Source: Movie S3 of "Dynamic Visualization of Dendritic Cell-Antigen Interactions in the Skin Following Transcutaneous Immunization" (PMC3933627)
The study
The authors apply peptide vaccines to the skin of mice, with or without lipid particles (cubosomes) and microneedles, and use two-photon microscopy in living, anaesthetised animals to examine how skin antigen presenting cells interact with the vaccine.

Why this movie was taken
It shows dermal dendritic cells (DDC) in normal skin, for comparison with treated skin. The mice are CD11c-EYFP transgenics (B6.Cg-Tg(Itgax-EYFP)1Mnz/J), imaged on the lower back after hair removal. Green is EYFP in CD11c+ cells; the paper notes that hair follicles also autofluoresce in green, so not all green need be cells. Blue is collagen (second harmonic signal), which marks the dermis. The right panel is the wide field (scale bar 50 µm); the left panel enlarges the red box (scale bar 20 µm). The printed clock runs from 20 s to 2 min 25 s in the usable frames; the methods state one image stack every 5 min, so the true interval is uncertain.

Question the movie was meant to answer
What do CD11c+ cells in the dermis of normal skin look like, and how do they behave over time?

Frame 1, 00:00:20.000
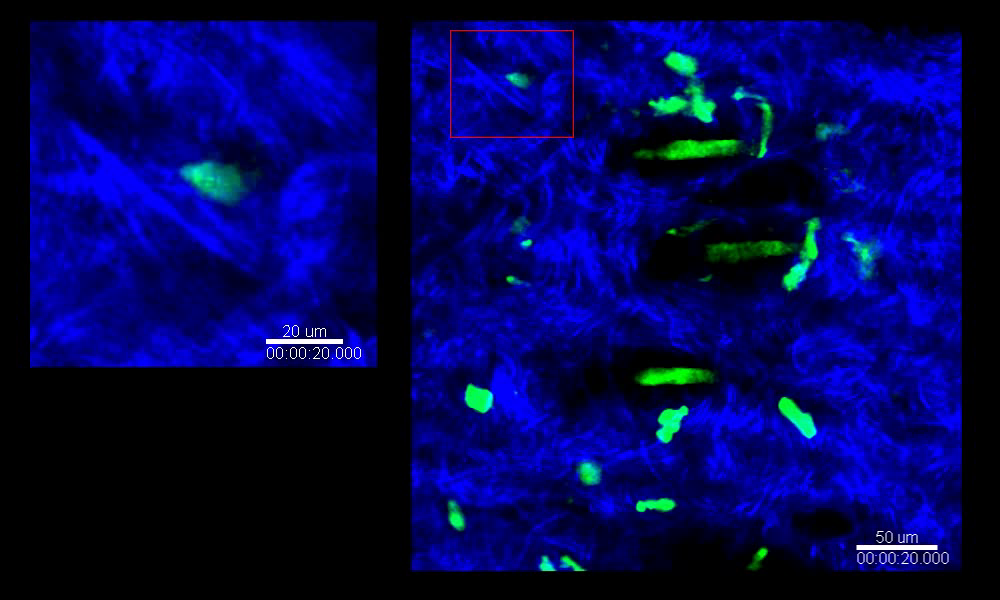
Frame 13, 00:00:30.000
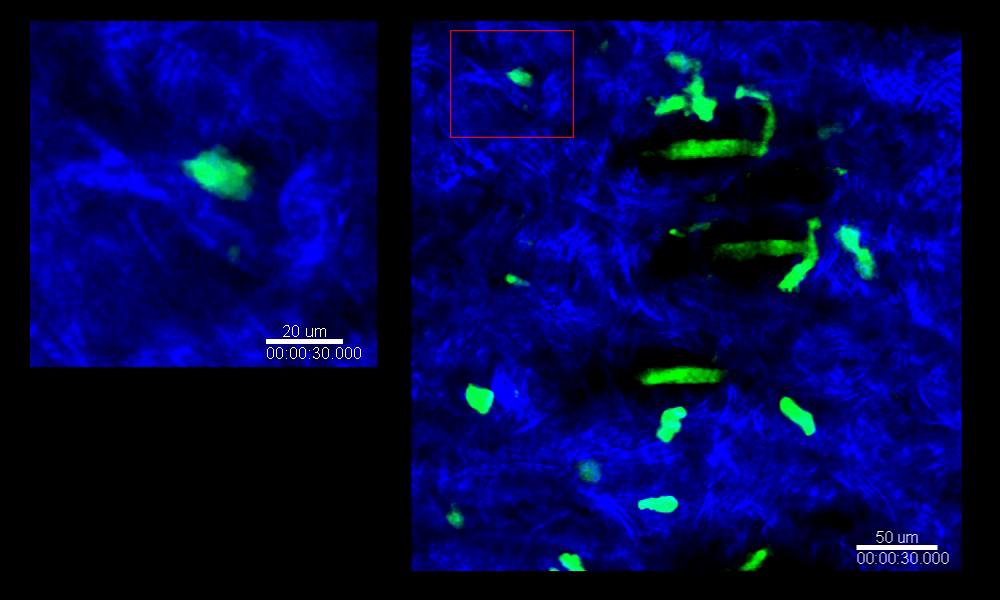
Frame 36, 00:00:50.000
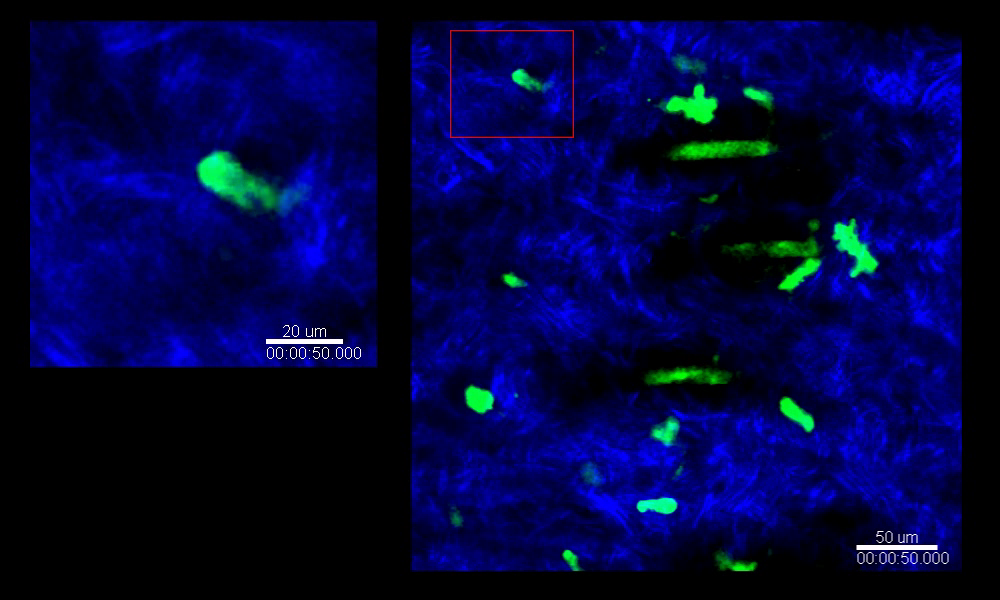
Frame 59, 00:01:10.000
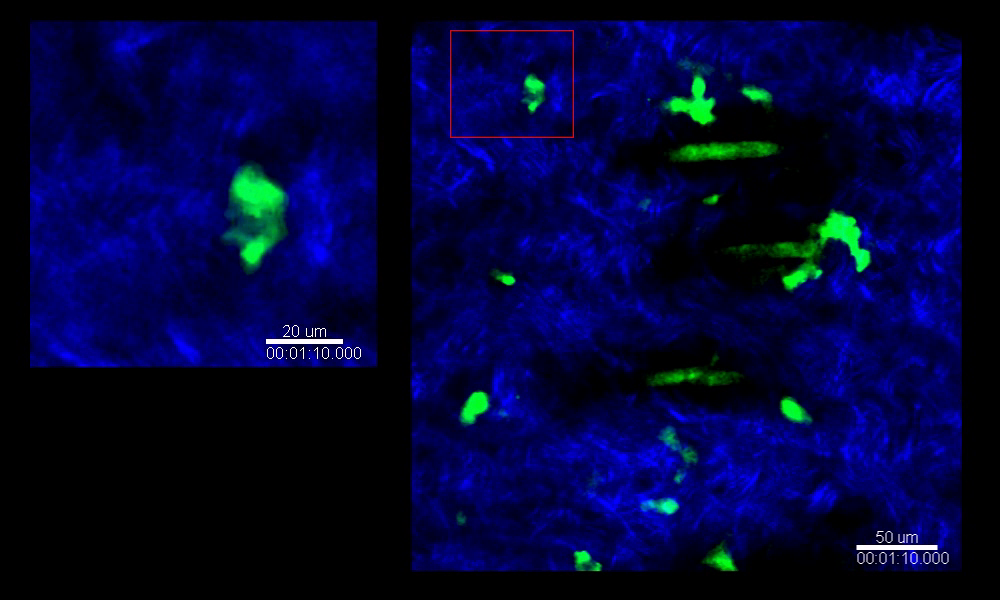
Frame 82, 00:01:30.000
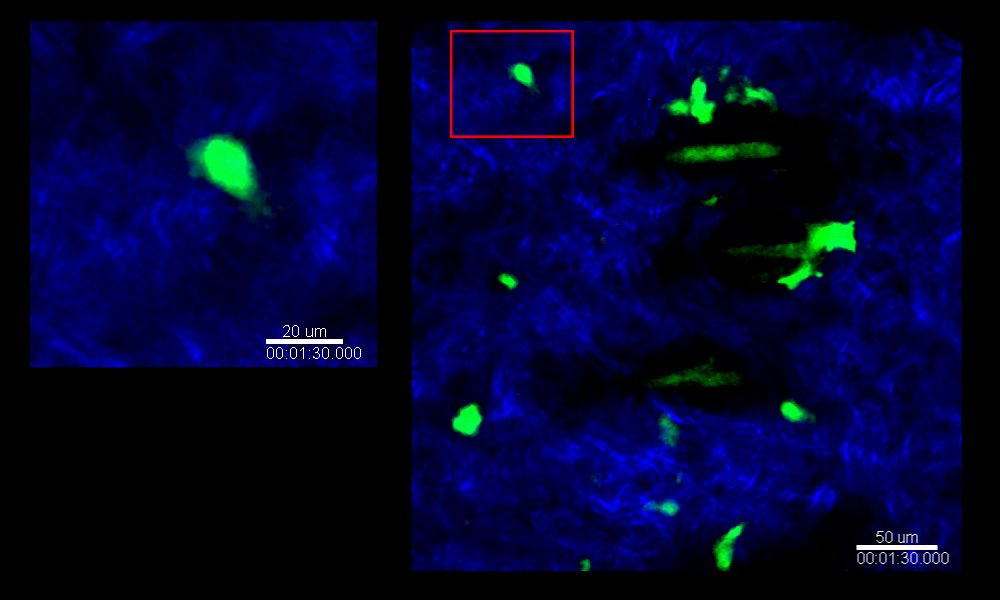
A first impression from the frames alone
A faint fixed fleck marks the site of the cell's second front about six stacks before that front appears. Seen: from 25 s to 45 s, and barely at 50 s, a dim EYFP-like fleck stays within about 3 µm of one place, apparently separate from the cell. At 55 s a larger patch appears at that place, and by 1:00-1:05 it is the bright tip of the cell's new arm. The earlier notes dated this front to 55 s and missed the fleck. Inference: the cell may already have held a thin process there, with its shaft below detection or out of section, and cytoplasm filled the process later. The turn would then follow an existing foothold, not a fresh choice of front. The fleck could instead be debris or vesicles that the cell reaches, or part of a second cell. A similar fleck ahead of one arm at 2:25 offers a second test, but the movie ends. One event could be coincidence.

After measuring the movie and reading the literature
Faint green speck precedes a skin cell's arm
In living mouse skin, one immune cell put out a new arm onto a spot where a tiny green speck had already sat for six image stacks; the speck may be an out-of-view part of that cell, but only 2 of 5 such spots in the movie were followed by an arm, which chance could explain.

Two limits come first. The raw z-stacks that would decide this are not available, and the count does not beat chance: 2 of 5 newly lit spots in the movie, around 3 cells, were later covered by an arm. In the wide scan that is 2 of 5 tracks with 1.0 expected, and a spot seen at 20 s beside the same enlarged cell got no arm.

Dermal dendritic cells in resting skin crawl and change shape, and the enlarged cell turns by putting out a second front. The spot the first reader saw beforehand is real. It is absent at 20 s, present in 6 of 6 stacks from 25 to 50 s, and about 11 µm from the body. It keeps its place in the tissue to within about 2-3 µm, although the body itself hardly moves until 50 s. Both panels show it. At 55 s a patch of the new arm covers most of its footprint, and after the cell leaves the site is dark for the last 13 stacks.

The most likely reading, for this one cell, is that the spot is part of the same cell whose connection is too thin or outside the displayed depth. Planes are 5 µm apart and these cells are elongated in depth in Figs 4 and 6. The spot goes when the arm goes, which fixed debris would not do. A random point at that distance had a 5-9% chance of lying on the first patch. One other cell gives a partial repeat, with a spot first, then the gap lighting up, then withdrawal and a returning spot.

Against it, the spot is weakest just before the arm appears, no thread is seen, and the imaged depth is probably drifting: the collagen pattern changes and nearby objects fade. Over eight stacks, a random point at the same distance is covered 20-24% of the time around the ring, and 43% in the spot's own neighbourhood with a larger disc. A second cell touching the first also remains possible.

No such spots are mentioned in the passages read or shown in Figs 1, 2, 3, 4 or 6. Dendritic cells in vitro are known to probe several paths before choosing one, and dermal ones to crawl in resting skin. In neutrophil-like cells early asymmetry does not predict the chosen front. What is left is one dated event and one partial repeat. Filling of a process already there, and a foothold that sets the turn, are inference and untested.

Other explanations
(a) Unrelated fleck reached by chance, about 25%. For: a random point at equal distance is covered within eight stacks 20-24% of the time on the whole ring and 43% when restricted to the fleck's neighbourhood in the wide panel with a larger disc. In the wide scan 2 of 5 de novo tracks were covered with 1.0 expected, P about 0.25. For the enlarged cell alone, 2 of 3 detached pieces on new ground were covered with about 1.0 expected, and one of the two was only 2.4 µm from the body. Against: lost after the arm leaves, unless taken up or out of slab. (b) Part of a second CD11c+ cell that moved in and touched the first, about 15%. For: the patch is nearly separate at first, and the paper reports vertical movement and DDC contacts. Against: only one body is seen to leave. (c) Depth drift alone, about 5%. For: the section changes throughout. Against: collagen correlation from 50 s to 55 s is 0.93, no jump, when the patch appears. (d) Noise, text or compression, under 1%: present in six distinct stacks and both panels.

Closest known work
Nearest: PMC7265309 (passages opened). DCs insert protrusions into several paths, then retract all but one; same idea that a process can be in place before the body commits; differs in being in vitro with the whole cell visible. PMC2583051 (passages opened): dermal DC in CD11c-YFP mice crawl in resting ear skin, polarized and often with lamellipodia, and extend and retract long pseudopods after parasite challenge; same cell type and method, no fleck-before-front analysis in the passages read. PMC10150694 (passages opened): neutrophil-like cells choose between fronts late and early structural asymmetry does not predict the choice, which speaks against a deciding foothold, in another cell type. PMC12307229 (passages opened): DC protrusion balance and leading edge fragments with Dock8 loss; only broadly related. Left as new: a detached-looking signal at the future arm site in one resting dermal DC in vivo, six stacks ahead, with one partial repeat.

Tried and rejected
Thread between fleck and body: none, uninformative because black is clipped and no known thin thread was available to test it. Debris at the site after the cell leaves: not seen. Fleck anchored to tissue, not body: not separable before 50 s, because the body barely moves. First wide scan mixed in hair follicles and fading cell remnants, so not used as a rate; the second excluded hair zones and used same-cell matched positions. Counting repeat visits gives 3 of 7 (P about 0.05), rejected as not independent and chosen after looking. Cytoplasm transfer in the second cell: its body dims 78% between 35 s and 1:05, but a neighbour dims 45% and the total is not conserved. Sites without an arm within eight stacks: (515,393), though a check has a cell within 3 µm of it at 2:20; (502,414), which vanished as its cell moved away; and the 20 s fleck at (259,142), seen in one stack.

